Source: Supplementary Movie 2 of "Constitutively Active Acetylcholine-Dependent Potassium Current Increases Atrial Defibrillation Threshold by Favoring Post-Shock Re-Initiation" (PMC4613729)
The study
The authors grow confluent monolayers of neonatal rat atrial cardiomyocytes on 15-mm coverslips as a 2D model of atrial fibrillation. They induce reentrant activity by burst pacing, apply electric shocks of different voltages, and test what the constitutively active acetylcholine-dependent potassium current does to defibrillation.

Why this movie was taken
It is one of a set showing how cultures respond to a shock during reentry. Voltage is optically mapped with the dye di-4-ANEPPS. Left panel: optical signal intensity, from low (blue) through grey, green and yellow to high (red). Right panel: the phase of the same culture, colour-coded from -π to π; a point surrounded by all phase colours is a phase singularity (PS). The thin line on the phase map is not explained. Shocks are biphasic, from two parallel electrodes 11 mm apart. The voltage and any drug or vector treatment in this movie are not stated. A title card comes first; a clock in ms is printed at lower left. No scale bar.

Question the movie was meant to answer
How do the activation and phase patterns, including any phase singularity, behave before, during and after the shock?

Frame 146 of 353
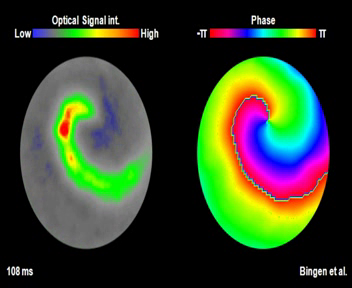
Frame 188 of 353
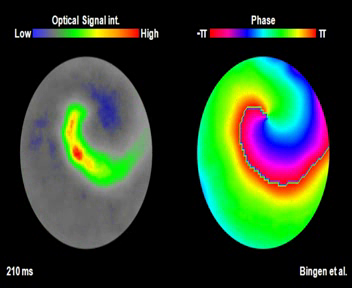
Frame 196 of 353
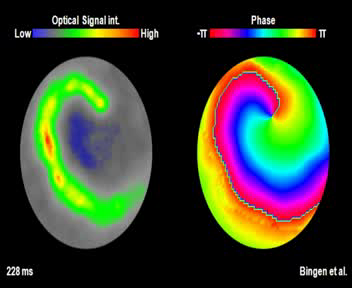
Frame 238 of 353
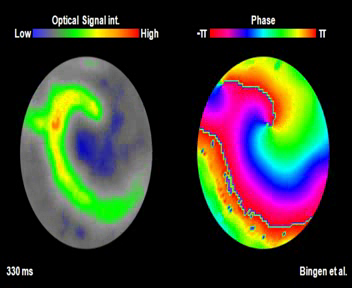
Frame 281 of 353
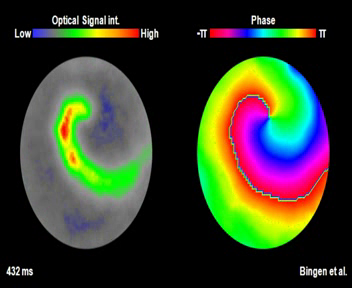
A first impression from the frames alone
The shock's strongest depolarisation nearly matches the rotor's own low-signal trough and exceeds ordinary wave amplitude. At 258 ms a ragged-edged central territory reaches or passes the top of the intensity scale over a wide area. Ordinary arms reach that level only in small spots. Its outline closely matches the low-signal region seen at the same rotor phase one turn earlier (186 ms), while the surrounding shock-excited cells at similar phase reach only middling signal. The cells that had just repolarised most deeply may therefore respond most, perhaps because deeper repolarisation frees sodium channels and reduces electrotonic loading during synchronous firing. This would be unexpected if the trough were purely a filter undershoot, which should lower the following peak rather than raise it. Spatial filtering of the normally narrow arm could explain part of the amplitude difference, but not the matching outline.

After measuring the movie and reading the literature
Shock response is largest in late-recovery heart tissue
In three of three movies of rotating waves in sheets of rat atrial cells, the shock response, scaled to each spot's ordinary beat, grew with the time that spot had had to recover, as the source paper already reports; a special role for the low-signal trough was not established.

A rotating wave leaves tissue at every stage of recovery, so one shock samples all stages. The first reader saw a central patch respond beyond the scale and proposed that the most deeply repolarised cells respond most.

What failed comes first. The trough outline does not match the patch better than the best rotated trough map in any of three movies. The stated timing is also wrong: the rotor turns in 54 ms, so 186 ms is 1.33 turns before 258 ms, and at the true counterpart the overlap is poor (Dice 0.31). Unfiltered traces and shocks at other phases, the decisive tests, are not available.

The patch itself is real. At 258 ms it covers 17% of the sheet, against at most 0.8% in any other frame. It is clipped, and the same tissue reaches only 0.50-0.64 on ordinary beats before and after.

The best-supported reading is recovery time. Scaled to each spot's ordinary beat, the response rises from 0.74 shortly after activation to about 1.55 late in the cycle. The same direction holds in three of three movies (rho 0.68, 0.54, 0.79). In this movie the patch also lies where every beat is large (0.67 against 0.43 outside). That second factor is not general: in Movie 3 signal strength does not locate the patch (0.45 against 0.44), and in Movie 1 the unscaled interval effect is weak (rho 0.19).

A remainder is unexplained. After interval, signal strength and their interaction, a lower pre-shock signal still goes with a larger response here (-0.54 at 186 ms, -0.22 at 240 ms). It is weaker in Movie 3 (-0.07, -0.24) and reversed in Movie 1 (+0.06, +0.28). Finer timing than 6 ms could produce it, and the signal is filtered (Fig 1b), so depth of repolarisation is neither shown nor excluded.

The source paper already has the principle. It states that shock-induced amplitude falls as the pre-shock interval shortens, and Fig 7c passes 100%, reaching about 116% at 42 ms. Fig 3, from this recording, shows the red shock stripe and, by eye, taller peaks in its optical-AP traces below the core, so filtering is unlikely to be the whole cause.

Seen: a clipped patch and an interval-dependent response in three recordings, one shock each. Inferred: that recovery of excitability causes it. Untested: sodium-channel recovery, electrotonic load and summation with the oncoming wave.

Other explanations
1. Deeper repolarisation gives an extra response (about 12%). For: residual partials -0.54/-0.22 in the main movie, surviving when clipped pixels are dropped (-0.55/-0.24); in Movie 3 -0.07/-0.24, and -0.27/-0.63 in late-recovery tissue only; within-interval rho with the 240-ms signal as strong as -0.90 before gain is removed. Against: Movie 1 gives the opposite sign (+0.06/+0.28; late +0.24/+0.54); a pixel's own usual trough depth adds nothing once gain is removed in 2 of 3 (+0.06, +0.03; Movie 3 -0.16, late -0.45); the outline match does not beat rotation; trough depth largely mirrors gain (rho -0.81, -0.75, -0.84). The signal is high-pass filtered, so it is not membrane potential. Finer activation timing or waveform differences could produce the residual.
2. Fixed gain alone: insufficient; normalising leaves the interval effect in 3 of 3, and the same tissue reaches only 0.50-0.64 on ordinary beats. Dice of highest-gain pixels: 0.67, 0.62, 0.09.
3. Spatial filtering of a narrow arm: a likely contributor, not separable in the movie. Arm half-width at most 12 px, territory 22 px. Against as whole cause: the 'optical AP' traces in Fig 3c also show taller shock peaks below the core, by eye about 1.1-1.5 times neighbouring beats; above the core they are smaller.
4. Summation with the natural wave due about 12 ms later: possible, untested.
5. Electrode or shock artefact: unlikely for a central patch with decay over 264-276 ms; plausible for the separate edge patch in Movie 3.

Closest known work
PMC4613729 (source paper, opened): same cells, shocks and recording; reports that shock-induced amplitude grows with pre-shock interval and passes 100% of normal. Left as new: only the comparison with the pre-shock trough outline, which failed its rotation control.
PMC4917258 (opened, selected passages): computer model of the same cells with restitution fits; no shock-amplitude map in the passages read.
PMC7194403 and PMC10013017 (search openings only, not opened): optical mapping of biphasic shocks in rat hearts, and simulated timing of low-energy pulses; related topics, no tested equivalence.
Searches: checks.

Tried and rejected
A check picked a 108-ms cycle (two turns); its interval results were dropped. A check used 54 ms but put freshly reactivated cells in 60-66 ms bins, giving a false fall at long intervals and weak overall correlations (normalised rho 0.26, 0.19, 0.48); a check restarts those cells and gives 0.59, 0.41, 0.63 over all cells. Raw trough correlation was rejected as evidence of depth because it mixes timing and gain. My first title said 'recovered longest'; it is narrowed, because the territory's median is 41 of 54 ms and the response levels off at 42-54 ms. Frames repeat 2-3 times per 6-ms sample (100 distinct). Ordering inside the clipped area cannot be read. The a check image-block tests treat neighbouring blocks as data points, so no p-values are given.

